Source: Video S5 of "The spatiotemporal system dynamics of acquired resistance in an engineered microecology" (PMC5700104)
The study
The authors built two non-motile E. coli strains. The "killer" secretes the quorum-sensing molecule AHL. The "prey" carries a circuit in which AHL bound to LuxR switches on lysis protein E; arabinose and IPTG induce LuxR. They film how the strains grow on nutrient-rich agar plates over days.

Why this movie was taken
It is a control. Prey (strain DZ10) alone was spread over an LB plate without arabinose or IPTG, with no killer and no added AHL. Whole-plate flatbed scanner images, 37 °C, one frame per hour, 0 to 100 hr (clock printed in frames). The standard plate is 8.5 cm across. Cell growth shows as a change in brightness of the plate. The red tint is probably the computed overlay described in the Methods (stated there for Videos S1 and S4): it marks where brightness is changing, in either direction, over about the last 5 hr; it is not fluorescence. The medium contained doxycycline, which induces mCherry in prey. The coloured strips at the image edges are not explained.

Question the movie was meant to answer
How does prey spread over a plate grow and change over time and space when no killer is present?

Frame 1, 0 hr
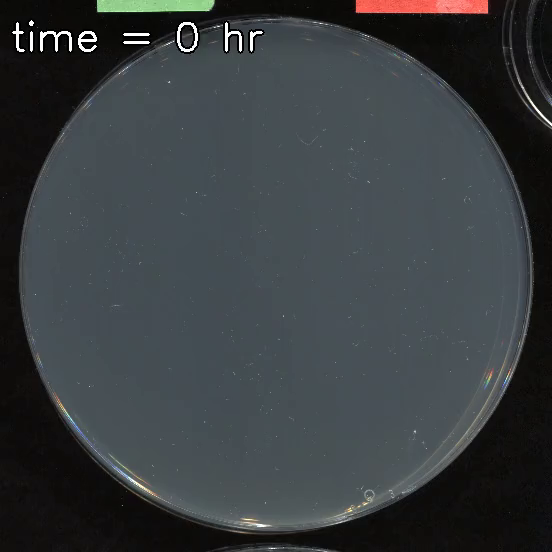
The prey lawn has not yet formed: cells of strain DZ10 are presumably scattered over the agar, but too sparsely to scatter detectable light. The plate is an even, dark disc, with no colonies or film that I can identify and no overlay marking recent change. The fine specks are already present at 0 hr, so they are more likely dust or agar flaws than growth.

The system is a clonal population of non-motile E. coli living on LB nutrients that diffuse through the gel. Because the cells cannot swim, each lineage can occupy new ground only by dividing and pushing its neighbours outward. Each cell carries a kill circuit: LuxR, induced by arabinose and IPTG, must bind AHL to switch on protein E, which in phage φX174 is known to block cell-wall precursor synthesis by inhibiting MraY, so that growing cells burst. Here inducers, killer and added AHL are all absent, so the circuit should stay off apart from any leak. Doxycycline should induce mCherry, though this scan does not measure its fluorescence.

The control therefore asks what prey do by themselves: how soon a lawn appears, how evenly it fills the plate, and whether it keeps changing once food runs down. Any later thinning could not simply be credited to a killer.

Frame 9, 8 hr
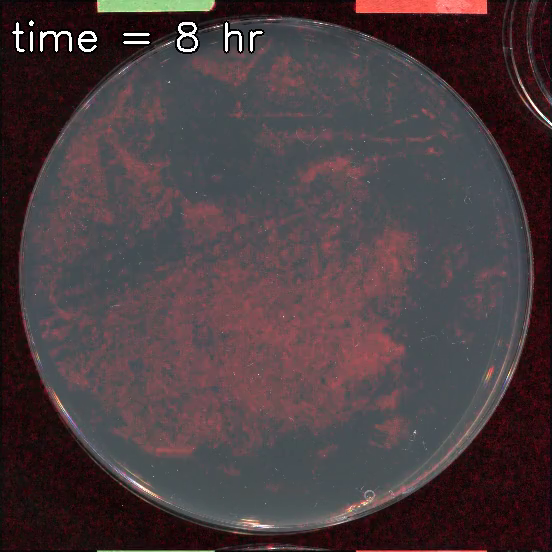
The prey have multiplied enough to register as a patchy young lawn. Nothing convincing marks the agar through 5 hr, faint patches of recent change emerge by 7 hr, and by 8 hr they are much stronger and cover much of the centre and one flank. The overlay needs about 5 hr of history, so its earlier absence says little, but the scan itself also stays even.

This abruptness fits exponential growth crossing a detection threshold: after any lag, E. coli on rich medium at 37 °C can double in roughly 20–30 min, so one hour can multiply biomass about four- to eightfold. The overlay gives no direction of change, but the plate beneath these patches is brightening, as growing prey would make it.

Ragged patches and straight streaks probably preserve the spreading strokes, with more densely seeded areas crossing first. Non-motile cells could not have migrated into such a pattern within hours. Unmarked areas are probably sparser or delayed rather than empty, and nothing suggests lysis.

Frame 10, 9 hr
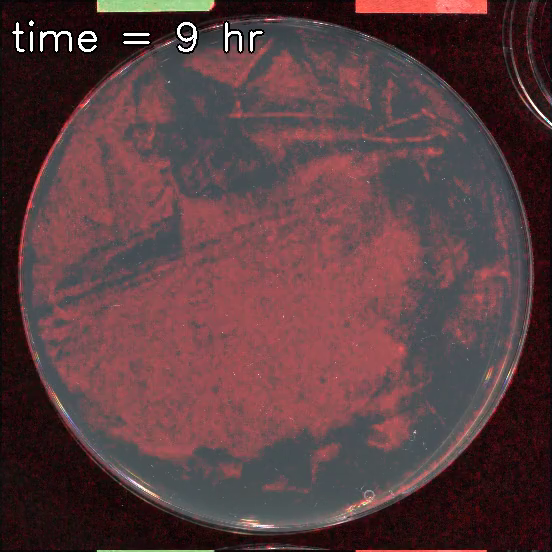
The prey lawn is thickening and filling in, with each patch growing where it was seeded. Much of the mottling in the centre has closed since 8 hr, the flank patch has consolidated, and separate new patches have appeared near the rim. The main patch's outer edge has moved little along much of its length. This fits local doubling bringing thinner areas over the detection threshold about an hour late, roughly two or three generations behind. Sideways pushing cannot explain it: non-motile E. coli colonies widen by only tens of micrometres per hour (about 45 µm/hr in radius on glucose minimal agar, PMC6411370), far less than the smallest distance resolved here (about 0.17 mm).

The lawn now outlines a straight-sided, unmarked wedge and sharper streaks, strengthening the case for spreading strokes. Some areas blank at 8 hr were evidently just delayed, but the wedge may hold very few cells. The remaining small dark spots are probably late-filling gaps rather than lysis. Because the overlay accumulates several hours of change, its strengthening need not mean faster division.

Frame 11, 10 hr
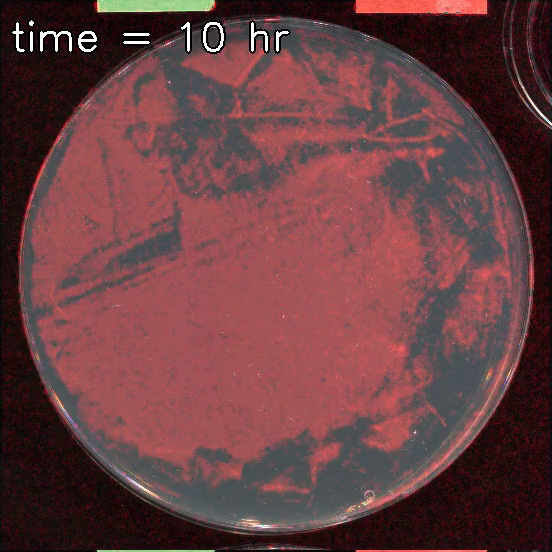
The prey lawn is becoming continuous as sparsely seeded areas catch up. Most of the fine mottling in the centre has closed since 9 hr, which supports reading those dark spots as late-filling gaps rather than lysis. Toward the rim, ragged new growth partly bridges the gaps between separate patches. Much of it appears as scattered islands inside the gaps, as expected if cells already there divided past the detection threshold, not if an edge advanced.

The centre's new evenness is informative: in pure exponential growth, a denser spot keeps its proportional lead, so the lead should fade only if crowded areas slow first. Per-cell slowing has probably begun: from 8 to 10 hr the early lawn brightens by roughly equal steps each hour instead of multiplying. In E. coli colonies elsewhere, only the well-fed bottom cells grow, so height rises linearly (PMC6411370). Dense films could also scatter less per added cell.

The wedge has narrowed along its margins, yet its core remains unmarked two hours after the first strong patches. At the assumed doubling times, its founders were probably at least 16-fold sparser, or absent.

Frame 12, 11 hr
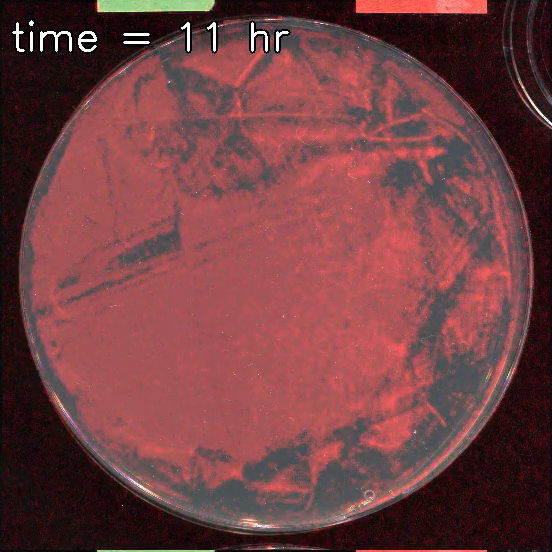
The prey are still filling in where they were seeded, and the early lawn keeps thickening at full pace. The central lawn's late-filling flank and the patches beyond it toward the rim carry a stronger overlay than at 10 hr, while the early-grown part of the centre stays even and weaker. That weaker overlay does not mean crowded prey are stopping: over this hour the early lawn brightens about as much as the flank and the rimward patches, and at least as much as in the hours before. A steady gain from an already crowded lawn fits slower division per cell but unchanged growth of the film as a whole. The patchier look farther out probably comes from sparser founders forming separate microcolonies.

The wedge's core is now speckled with new signal, so the earlier option that founders were absent no longer holds for much of it; its prey were probably very sparse. Scattered specks suggest isolated microcolonies becoming detectable rather than a margin closing in. Gaps toward the rim are shrinking in the same piecemeal way, though several dark channels persist. Nothing indicates lysis.

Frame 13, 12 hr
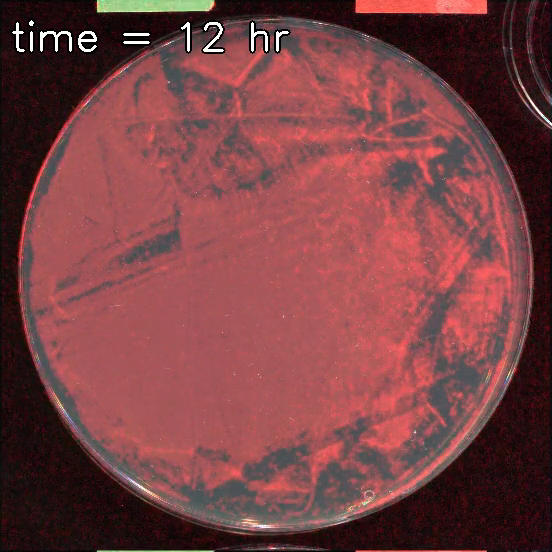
The prey are still thickening patch by patch, and the smooth, weaker-overlay state of the early lawn has extended into its late-filling flank. Mottling there has softened since 11 hr, while patches nearer the rim now carry the strongest recent change. The smoothing is not arrest: the flank brightens over this hour at its fastest yet, and the centre continues almost unchanged. Separate microcolonies are probably merging into a continuous film, so the gain becomes even from place to place.

The remaining gaps shrink unevenly. The speckled wedge and the gaps near the rim gain more islands, but the channel beyond the flank narrows while keeping a dark core, and a narrow strip within the early lawn barely changes. These cores lag the first strong patches by four hours, so their founders were extremely sparse or absent. Dense neighbours may also be draining nutrients: small molecules diffuse a few millimetres through agar in this time, comparable to the channel's width. The cores have stayed unmarked rather than losing a lawn, so they do not indicate lysis.

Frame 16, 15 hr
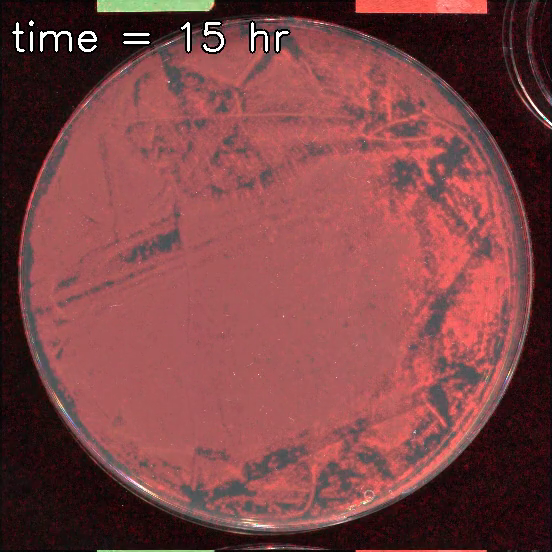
The prey are still growing fast across the plate, but the earliest lawn has begun to slow. Since 12 hr its brightness has climbed about 20% more slowly than over the preceding four hours, whereas areas that appeared from about 10 hr onward have gained as fast as before or faster. The flank has lost most of its mottling and joined the smooth, weaker-overlay centre, while the patches beyond the channel toward the rim have consolidated and now carry the strongest recent change. Their sparser founders probably started late and still find usable nutrients, while the crowded early lawn is probably the first to draw its agar down.

The remaining gaps are nearly static: islands break up their edges, but the cores of the channel and narrow strip persist, as expected if few or no founders landed there and non-motile neighbours cannot invade.

Areas of lawn continue to brighten rather than dim, so nothing in this interval points to lysis.

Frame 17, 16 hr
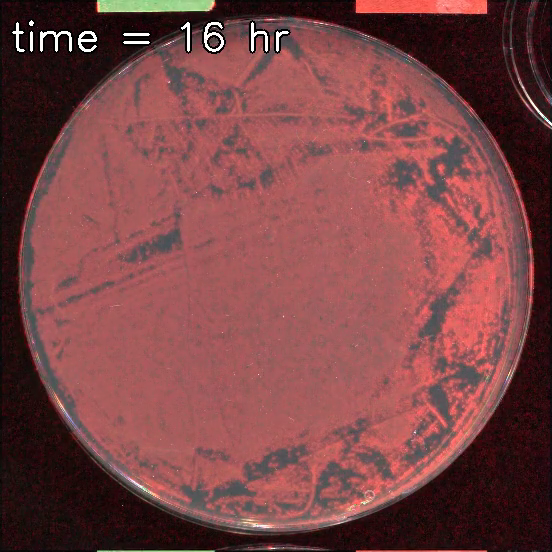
The prey now slow over almost the whole plate within about an hour. The early lawn had gained brightness at nearly constant steps until 15 hr; from here its gain drops to less than half of that. The late patches beyond the channel slow more gently and still carry the strongest recent change, though their overlay has dulled slightly. So broad a drop, with no front crossing the lawn, suggests that neighbouring prey are meeting a shared limit, probably falling nutrients in the agar, rather than each area running down on its own schedule.

In the early lawn, the smooth overlay is breaking into fine, duller speckles spread across the centre. The window now reaches back only to about 11 hr, so the fastest growth is leaving it, and small local differences or scan noise would then show as speckle. The lawn still brightens slightly, which argues against net loss by lysis.

The channel, narrow strip and rim gaps have not filled, which again argues against non-motile prey invading empty agar.

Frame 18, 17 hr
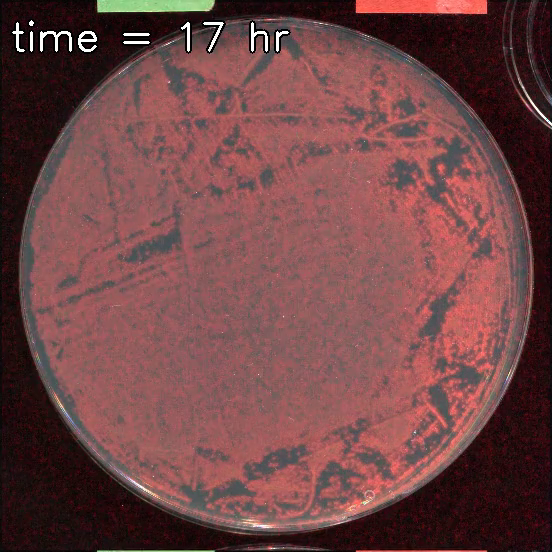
The prey across the early lawn are nearing growth arrest together, the middle being furthest along. Since 16 hr the fine speckling there has become denser and spread toward the rim, including much of the side around the narrow strip, with no travelling front. That fits similarly seeded cells depleting their local nutrients at about the same time; oxygen shortage within the thickening film and acetate build-up may add to it. As residual growth nears the detection limit, scanner noise alone could create the speckles, so each need not be a distinct group of arrested cells.

The late patches beyond the channel still carry the strongest recent change, though they too look duller and grainier. Prey along the narrow strip also keep more overlay than the middle, perhaps because they started sparser or draw on unused nutrients beneath the gap. The gap cores remain essentially unchanged. Speckling everywhere without sustained clearing suggests slowing growth rather than lysis, although scattered leaky lysis cannot be excluded.

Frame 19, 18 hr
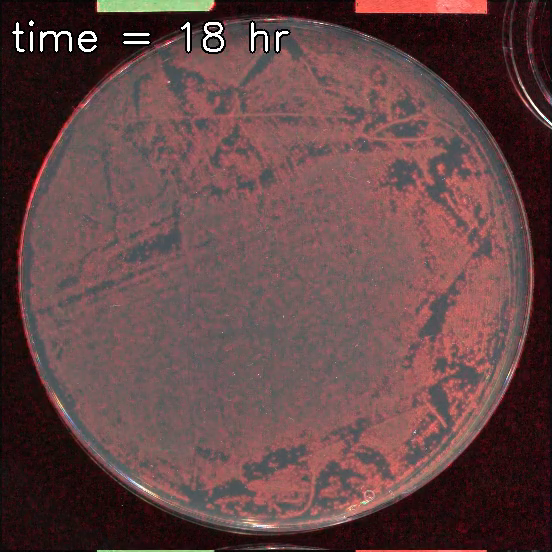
Most of the early lawn now appears close to growth arrest. Since 17 hr its overlay has faded sharply from the middle out to the rim on the narrow strip's side, leaving speckles over a grey film. With the window now reaching back only to about 13 hr, this fading probably reports slowing that began hours ago, not an abrupt stop in the last hour.

The film matters for the control: it looks paler than the gap cores, so biomass appears to have stayed in place as recent change faded. That strengthens growth arrest over wholesale lysis, though leaky killing balanced by division would be hard to see.

Prey in late patches beyond the channel and along many gap margins keep more overlay, consistent with sparser founders or nutrients reaching them from under empty agar, but they too have dulled. Gap cores remain unfilled. The new bright arc on the plate's edge is probably a slight plate shift, not growth.

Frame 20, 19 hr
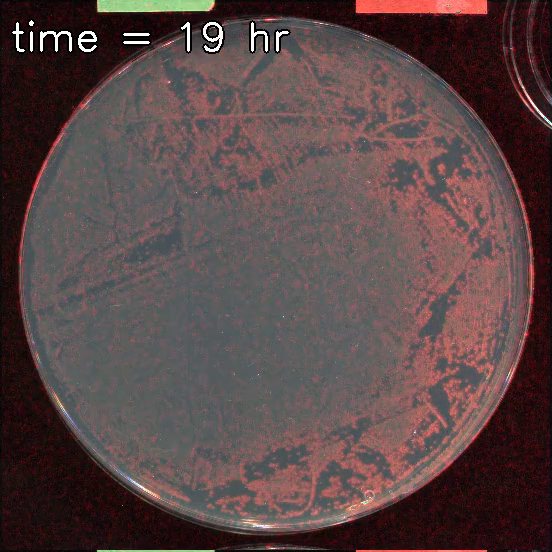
The prey in most of the early lawn have almost stopped gaining biomass, and the slowdown now reaches the flank and the interiors of the late patches. Since 18 hr the centre has faded to a nearly bare grey film with faint speckles. Similar speckles appear off the plate, so much of what remains there may be scanner noise. The film is still paler than the gap cores and even brightens a little, so slowing cells have stayed in place, with no sign of wholesale lysis.

The strongest change now comes from beaded microcolonies and streaks bordering the gaps, while the continuous patch beyond the channel has dulled. From 15 to 19 hr, late-appearing areas like these brightened about one and a half times as fast as the early lawn. Prey beside empty agar have fewer competitors and can probably draw nutrients from under the gap, so they keep growing longer; their later start could also contribute.

Even so, the gaps barely narrow: continued growth there probably thickens colonies more than it widens them.

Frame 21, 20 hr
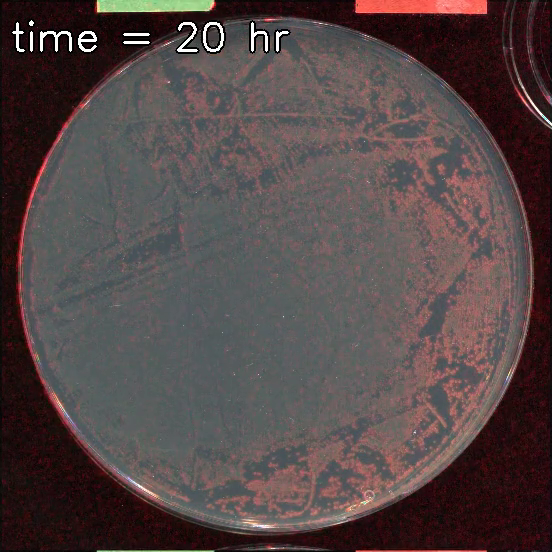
The prey's growth arrest is spreading through the late-seeded areas, leaving isolated microcolonies and gap margins as the main sites of recent change. Since 19 hr the flank and the continuous late patches have become greyer from their interiors, including the patch beyond the channel, while beaded colonies and streaks near the rim keep the strongest overlay. The window now reaches back to about 15 hr, so some of this fading reports slowing that began earlier.

Prey along the narrow strip have also faded almost to the level of the lawn around them, although they border a gap. This qualifies my 19 hr emphasis on gap nutrients: being beside empty agar is not enough. The strip may hold too small a reserve, shared with dense early neighbours, whereas prey near the rim also started sparser and later.

The faded film remains paler than the gap cores, and the gaps keep their outlines, so arrest still fits better than wholesale lysis.

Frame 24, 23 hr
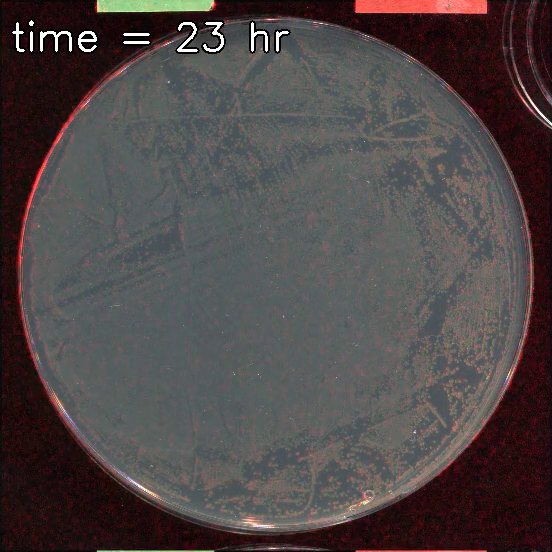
The last prey to keep growing, the microcolonies and streaks near the rim, are now approaching growth arrest, so almost the whole population is nearly static. Since 20 hr the overlay has faded progressively through the flank's outer edge and the patch beyond the channel, leaving only a faint tint on beaded colonies and streaks.

The overlay makes these prey seem to stop about four hours after the centre, but it looks back 5 hr and therefore favours areas that recently gained most. Brightness itself shows a smaller delay: areas that appeared three to six hours late reached nine-tenths of their plateau only about one to two hours after the early lawn, at roughly 20–21 hr rather than 19 hr. Arrest is thus more synchronous than onset. A later start does not buy an equally late finish, probably because neighbours drain nutrients from agar that late founders have not yet used; small nutrients can diffuse several millimetres over many hours. Falling oxygen or waste build-up could act in the same shared way.

Pale colonies remain where the overlay faded, and the gap cores stay empty. The grainier margins probably expose spaces between colonies that the overlay had blurred, rather than lysis.

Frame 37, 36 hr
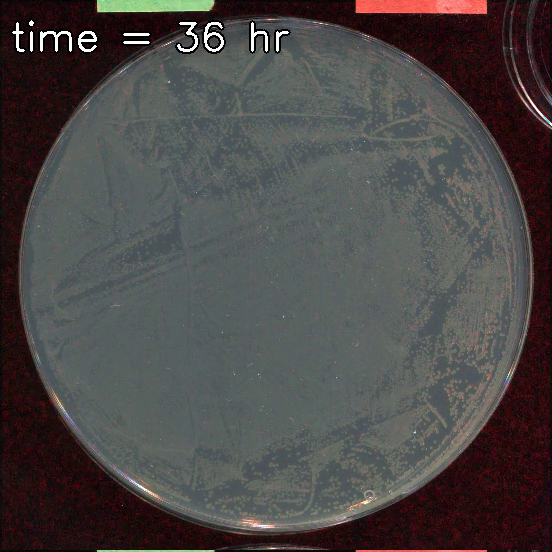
The prey population has settled into a slow, stationary-phase-like state, as expected of cells on spent medium. The scattered overlay in the lawn mostly clears by about 30 hr, while the film stays in place and the gaps keep essentially their 23 hr outlines. Yet the lawn is not fully static: over these 13 hours its scattering rises by roughly another 10%, too gently for a 5 hr overlay to mark, while the gap cores hardly change. Slow growth on leftover or recycled nutrients is likely; changes in cell shape, packing or pigment could contribute. In other work, starved E. coli switch to RpoS-dependent maintenance, and division may be partly balanced by death, which this scan cannot separate.

A faint tint lingers on microcolonies and streaks near the rim, consistent with their also adding a little biomass. Accumulated mCherry colouring dense colonies is another possibility.

For the control, the important result is persistence. The lawn shows no spreading clearing, so any leak of protein E has not caused visible net loss. Low-level lysis remains possible.

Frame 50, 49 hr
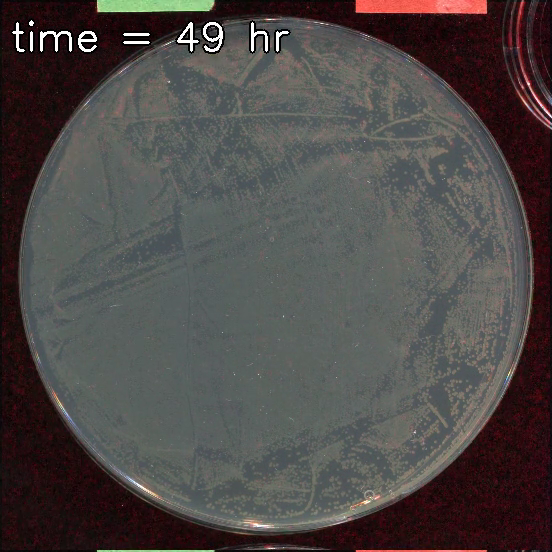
The prey remain in a slow, stationary-phase-like state, about 26 hours after most growth ended. The lawn, the streaks and the empty gaps keep their 36 hr outlines, and colonies beside open agar have not visibly widened. Non-motile cells on spent, partly drained agar probably have neither the means nor the nutrients to expand sideways.

The prey do become slightly brighter and warmer in tone, and unevenly: the early patch beyond the narrow strip and the colonies near the rim gain most, the opposite side of the early lawn least, and the gap cores only a little. Because the gain follows the prey more than the bare agar, slow thickening or pigment in the cells fits better than drying of the medium alone.

Faint tint on colonies near the rim comes and goes, and the plate's edge and a neighbouring plate also flicker, suggesting small shifts between scans. The flicker itself is therefore not growth, but the steady brightening beneath it leaves slow growth there possible. No clearing appears, so the uninduced circuit still causes no visible net loss, though balanced death and regrowth would be hidden.

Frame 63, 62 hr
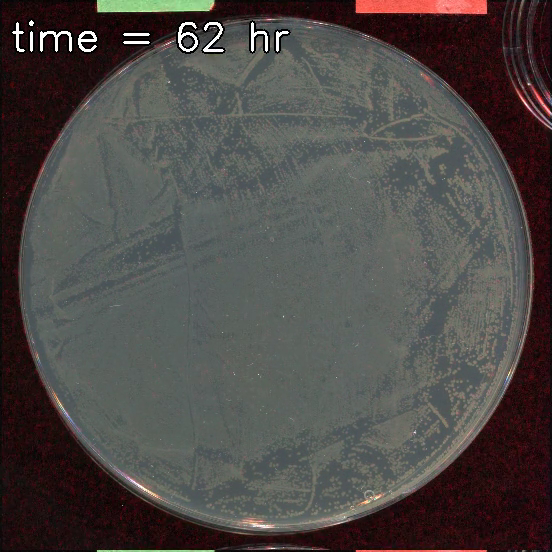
The prey hold their stationary-phase-like state for another 13 hours. The lawn, streaks and microcolonies keep their 49 hr outlines, and the gaps have neither filled nor widened. Tint on colonies near the rim flickers and is mostly weaker by 62 hr. Even so, prey continue to brighten slightly: since 36 hr the densest colonies have gained most and the gaps least. These colonies may therefore still be thickening very slowly, or accumulating pigment such as mCherry; edge-on light shifts may account for part of it near the rim.

Persistence says less about leak than my 36 and 49 hr notes implied. Protein E blocks wall-precursor synthesis; in other work its lysis is linked to cell division and is induced in growing cultures (PMC11126076), so starved prey would probably tolerate some leak. The stronger evidence is earlier: prey grew into a dense lawn while dividing fast and most vulnerable. In the study's plate with both inducers but no AHL (Video S3), the film reached only about a quarter of this brightness by 18 hr and separate colonies later outgrew it. Any leak without inducers was evidently much weaker.

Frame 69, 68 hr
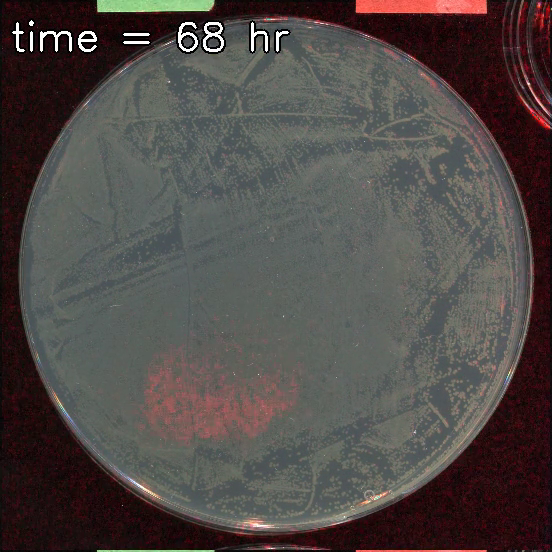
The static prey lawn has begun to lose scattering locally, roughly 45 hours after fast growth there ended. Apart from faint tint at 64 hr that faded, the overlay stays quiet through 65 hr, although the lawn beneath is already dimming slightly. At 66 hr an oval patch of recent change appears inside the early-grown lawn, widening from about 1.5 to 2.6 cm and strengthening by 68 hr. The change is a dimming: by 68 hr the middle of the patch has lost about an eighth of the brightness that prey growth had added. The gaps and colonies nearer the rim keep their outlines.

The patch's edge advances by 2–3 mm per hour, far too fast for non-motile prey to spread by division. Cells already in place must be changing, or something beneath or above them is. Partial lysis, shrinkage of starved cells, a shift in pH or metabolites, and drying are all possible; regrowth on released nutrients is not, because the film is darkening rather than thickening.

Most of the film remains, and no killer or added AHL is present, so this is not evidence that the kill circuit fired. It does qualify my static picture through 62 hr.

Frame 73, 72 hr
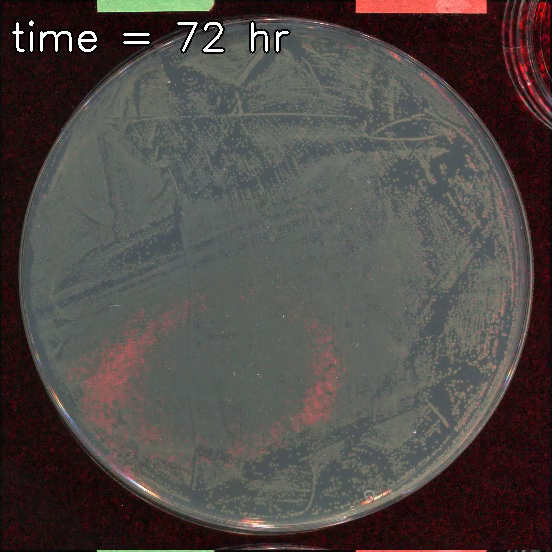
The prey lawn is being crossed by a wave of dimming that sweeps outward from the 66 hr patch. By 69 hr its centre begins to lose overlay, and by 72 hr an incomplete ring about 4.5 cm across surrounds a quiet interior. The interior has not recovered: its brightness stays about an eighth to a sixth below the earlier prey signal, so the overlay fades only because the change there is complete. Prey behind the front have entered a new, weaker-scattering state, while the film persists.

The flanks advance about 1.5–3 mm per hour on average, fastest from 68 to 69 hr. Non-motile growth cannot explain this speed.

A comparable dimming ring, of similar depth, spreads in the study's Video S4, where a killer is spotted on prey; it starts beside the killer at about 40 hr and advances roughly 1–2 mm per hour. The present ring shows that prey can produce such a wave with no killer. A metabolic or lytic relay through starved cells, a spreading pH or waste signal, or a drying front could each drive it; a motile contaminant is less likely, given the sudden, wide onset. The ring weakens where it reaches sparse colonies near the rim, perhaps because little lawn is there to reveal it.

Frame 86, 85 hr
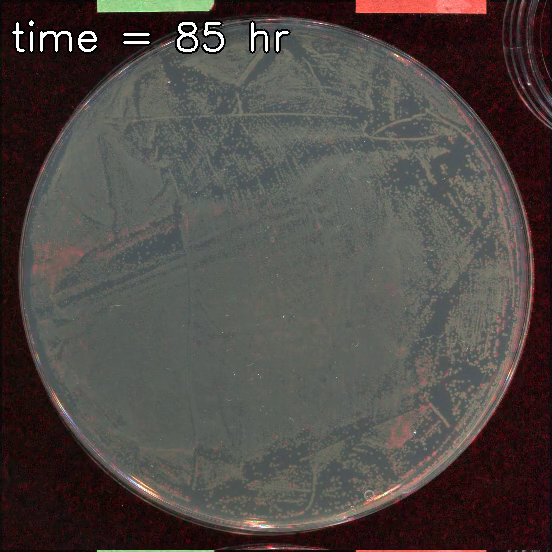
The prey are still undergoing the outward-moving dimming, which has now crossed most of the early lawn and reached late-seeded patches. From 72 to 81 hr the flank facing the channel advances about 1 mm per hour, slower than before, then breaks up among sparse colonies. By 85 hr the strongest signal lies in patches beyond the narrow strip and beyond a rim gap.

Crossing thinly seeded agar suggests the influence travels through the gel or air, so continuous prey are not required; relay between scattered colonies remains possible. Denser prey lose more brightness than sparse prey, and the gap cores lose little, so the change lies mainly in the cells or their film, not in the bare agar. Shifting pH or metabolites, shrinkage of starved cells, or partial lysis could each do this; drying would have to act on the film itself.

The swept lawn stays darker and warmer in tone than before, by roughly an eighth of the signal that growth had added, with the shorter wavelengths losing most. Prey film and colonies persist, so there is no wholesale clearing, but partial lysis cannot be dismissed. Without killer or added AHL, nothing here shows circuit activation.

